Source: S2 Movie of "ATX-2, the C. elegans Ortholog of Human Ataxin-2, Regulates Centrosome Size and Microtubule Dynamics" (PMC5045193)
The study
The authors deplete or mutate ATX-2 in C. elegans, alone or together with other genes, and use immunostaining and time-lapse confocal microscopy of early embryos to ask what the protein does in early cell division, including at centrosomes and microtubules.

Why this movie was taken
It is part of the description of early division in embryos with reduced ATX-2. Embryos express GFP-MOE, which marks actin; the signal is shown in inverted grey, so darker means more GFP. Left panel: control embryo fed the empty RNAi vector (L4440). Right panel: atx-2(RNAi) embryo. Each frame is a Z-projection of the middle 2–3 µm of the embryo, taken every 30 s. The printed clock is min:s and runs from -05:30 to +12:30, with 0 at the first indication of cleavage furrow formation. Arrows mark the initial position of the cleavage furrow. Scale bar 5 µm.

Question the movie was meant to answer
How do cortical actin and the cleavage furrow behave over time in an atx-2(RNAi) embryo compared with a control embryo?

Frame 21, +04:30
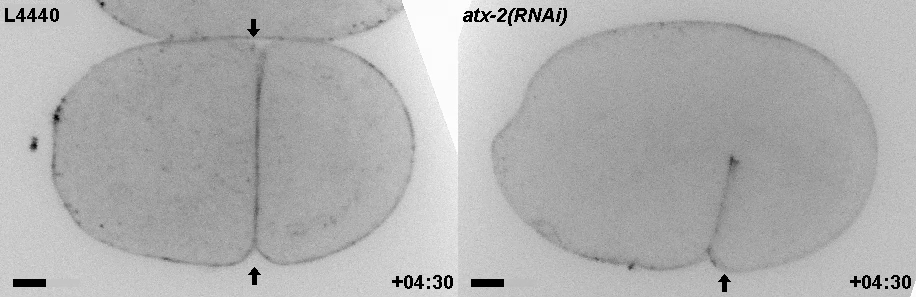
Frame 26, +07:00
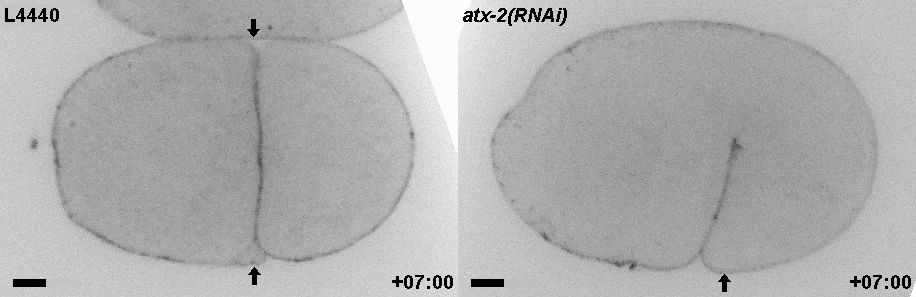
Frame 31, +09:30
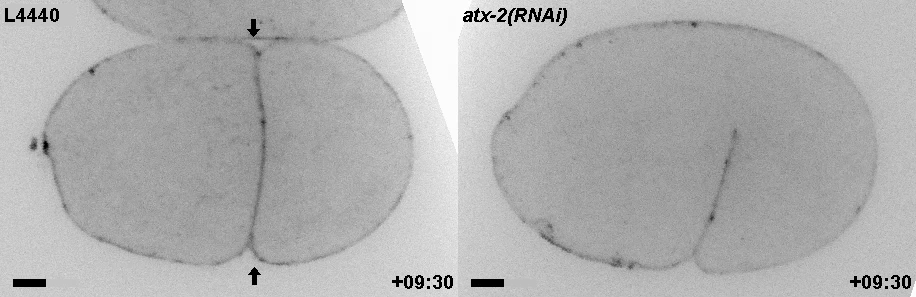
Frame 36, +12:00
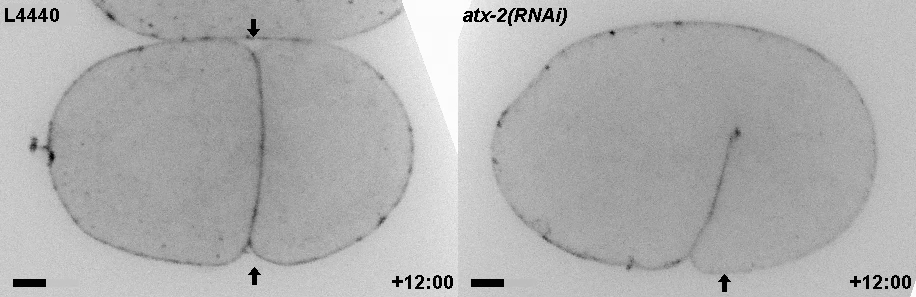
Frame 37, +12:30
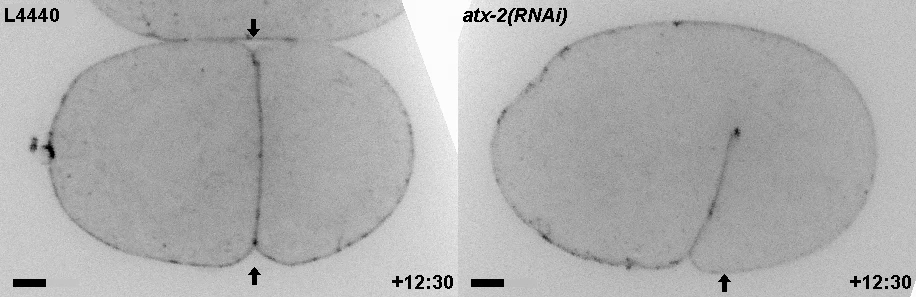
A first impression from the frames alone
The furrow mouth moves toward a nearly fixed actin landmark, so cortex between them shortens or enters the furrow. Seen: from about +03:30 to +12:30 a dense actin spot or cluster on the anterior flank keeps nearly the same position. The furrow mouth moves about 4-5 µm anteriorly toward it, so the surface between them shortens by about a third by eye. Over the same period the mouth-to-tip furrow grows from about 12 to about 20 µm. Cortex posterior of the mouth stays smooth and actin-poor, while the anterior flank is rich in foci. Inference: the drift is not whole-cortex sliding. Either the anterior cortex contracts locally, or anterior surface rolls into the furrow wall while the slack posterior side spreads. The furrow could then keep lengthening and pivoting after its tip has nearly stalled. The notes describe the drift but not this landmark. The cluster may not be one identical structure throughout.

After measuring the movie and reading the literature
Stalled furrow mouth creeps over near-still surface
In one worm embryo depleted of ATX-2, the outer opening of a one-sided, stalled division furrow creeps forward for nine minutes, and two tracked spots suggest that outer surface is becoming furrow wall and not that the cortex there is shrinking.

First, the limits: this is one embryo, one outer landmark and one furrow-wall spot. The deciding test, marks on both walls in several embryos, could not be run.

A dividing cell must turn outer surface into new wall between its daughters. In this atx-2(RNAi) embryo only one side furrows and the tip stalls, yet the furrow's outer opening keeps moving. The first reader saw it approach a fixed actin spot and asked whether the cortex between contracts or enters the furrow.

The movement is real. The mouth travels 3.9 µm anteriorly between +03:30 and +12:30, and the surface between spot and mouth falls from 14.3 to 9.75 µm. The outline stays fixed to about a pixel. The landmark is one continuous structure but lies on the outer face of the cortex and may be stuck to the eggshell.

A second spot, inside the furrow wall from +05:00, separates the explanations. The path from outer spot to wall spot stays at 16.5 ± 0.2 µm, while the outside loses 0.28 µm/min and the wall gains 0.29. Started at 20 other wall positions, the same tracker never gave this constancy. A contracting anterior cortex should have shortened that path; it did not. Surface becoming wall fits, more like a cleft closing over a nearly still surface than material rolling in. The posterior free surface lengthens meanwhile.

Some measurements go against a simple version. One anterior cluster moves anteriorly, both spots drift slightly the same way, and a second wall spot moves inward. The wall also lengthens between the first spot and the tip, so closing at the mouth accounts for about half of late furrow growth. Before +05:00 marks move 1-2 µm toward and into the furrow, as ordinary cortical flow would give.

The cause is untested. Spreading, adhesion or unequal tension could each drive it. The control mouth shifts about 1.5-2 µm and mostly returns, alongside a curving contact like that in PMC3254656.

No other opened movie, 0 of 3, labels actin or membrane. In S1 a cusp also drifts, but another notch turns the same way, suggesting whole-surface rotation, so drift need not have one cause.

The source caption already says the furrow position 'is not sustained'; Figs 1 and 7 only score failure. In wild type, non-shortening cortex is known to flow to the ring (PMC6063732). What remains is a single-embryo variant of a known process: a stalled furrow that may also lengthen at its surface end.

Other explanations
1. Local contraction of anterior cortex. For: outer arc shortens 32%; antB moves anteriorly (-0.30 ± 0.19). Against: path from landmark to wall spot does not shorten (+0.01 ± 0.04). About 15%; viable if the landmark is not cortical or the wall spot is posterior.
2. Cortex flowing continuously round the mouth into the furrow. For: f18-23 marks move 1-2 µm mouthward and inward; a second wall spot moves inward later; known in wild type (PMC6063732). Against after f23: landmark and first wall spot do not move inward (-0.07, -0.06 µm/min). About 20% as the main late cause.
3. Embryo or whole-surface rotation. For: in S1, over f16-22, upper notch -70° to -26° and furrow cusp 67° to 99° turn the same way. Against here: both spots nearly hold station while the mouth moves. About 5%; out-of-plane roll cannot be excluded.
4. Landmark stuck to the eggshell. For: outer position. About 25%, overlapping with the others: mouth displacement stands, inference about cortex weakens.
5. Stage drift or display artefact: outline fixed to about 1 px. About 2%. The vertical line in the posterior kymograph is the printed arrow.

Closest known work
Nearest: PMC6063732 (passages read), surface maps of wild-type C. elegans first cytokinesis: polar cortex expands, intervening cortex flows to the ring without expansion or compression, more cortex enters from the posterior. Same: non-shortening cortex becomes division plane. Left as new: in one failing, one-sided furrow the mouth itself moves late over a nearly still anterior side.
PMC3254656 (passages read): late AB/P1 contact curves from higher AB tension; resembles the mostly reversible control shift.
PMC12236823 (passages read): tensions set blastomere contact angles; a possible mechanism only.
PMC10709429 and PMC12013513 (passages read): unilateral ring closure; leading versus lagging edge, not AP migration of the mouth.
PMC12426773 (passages read): another atx-2 allele, with eggshell defects and cytokinesis failure; no mouth drift in the passages read. Gnazzo et al. 2016 (ATX-2 in cytokinesis), cited there, was not found and not read.

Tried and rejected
An outer-boundary cusp finder locked onto the printed arrow in the right panel; replaced by minimal-cost path tracing checked by overlay. Phase correlation gave near-zero shifts, but text or fixed pattern may dominate, so outline edges were used. Unconstrained darkest-pixel tracking jumped between foci; continuity tracking used instead, with a start-position null (its first run, a check, crashed after one spot). S1 contours sometimes merged the neighbouring embryo, so notch angles are rough. The wider claim that late furrow growth is all at the mouth end was dropped: the wall lengthens nearer the tip too.

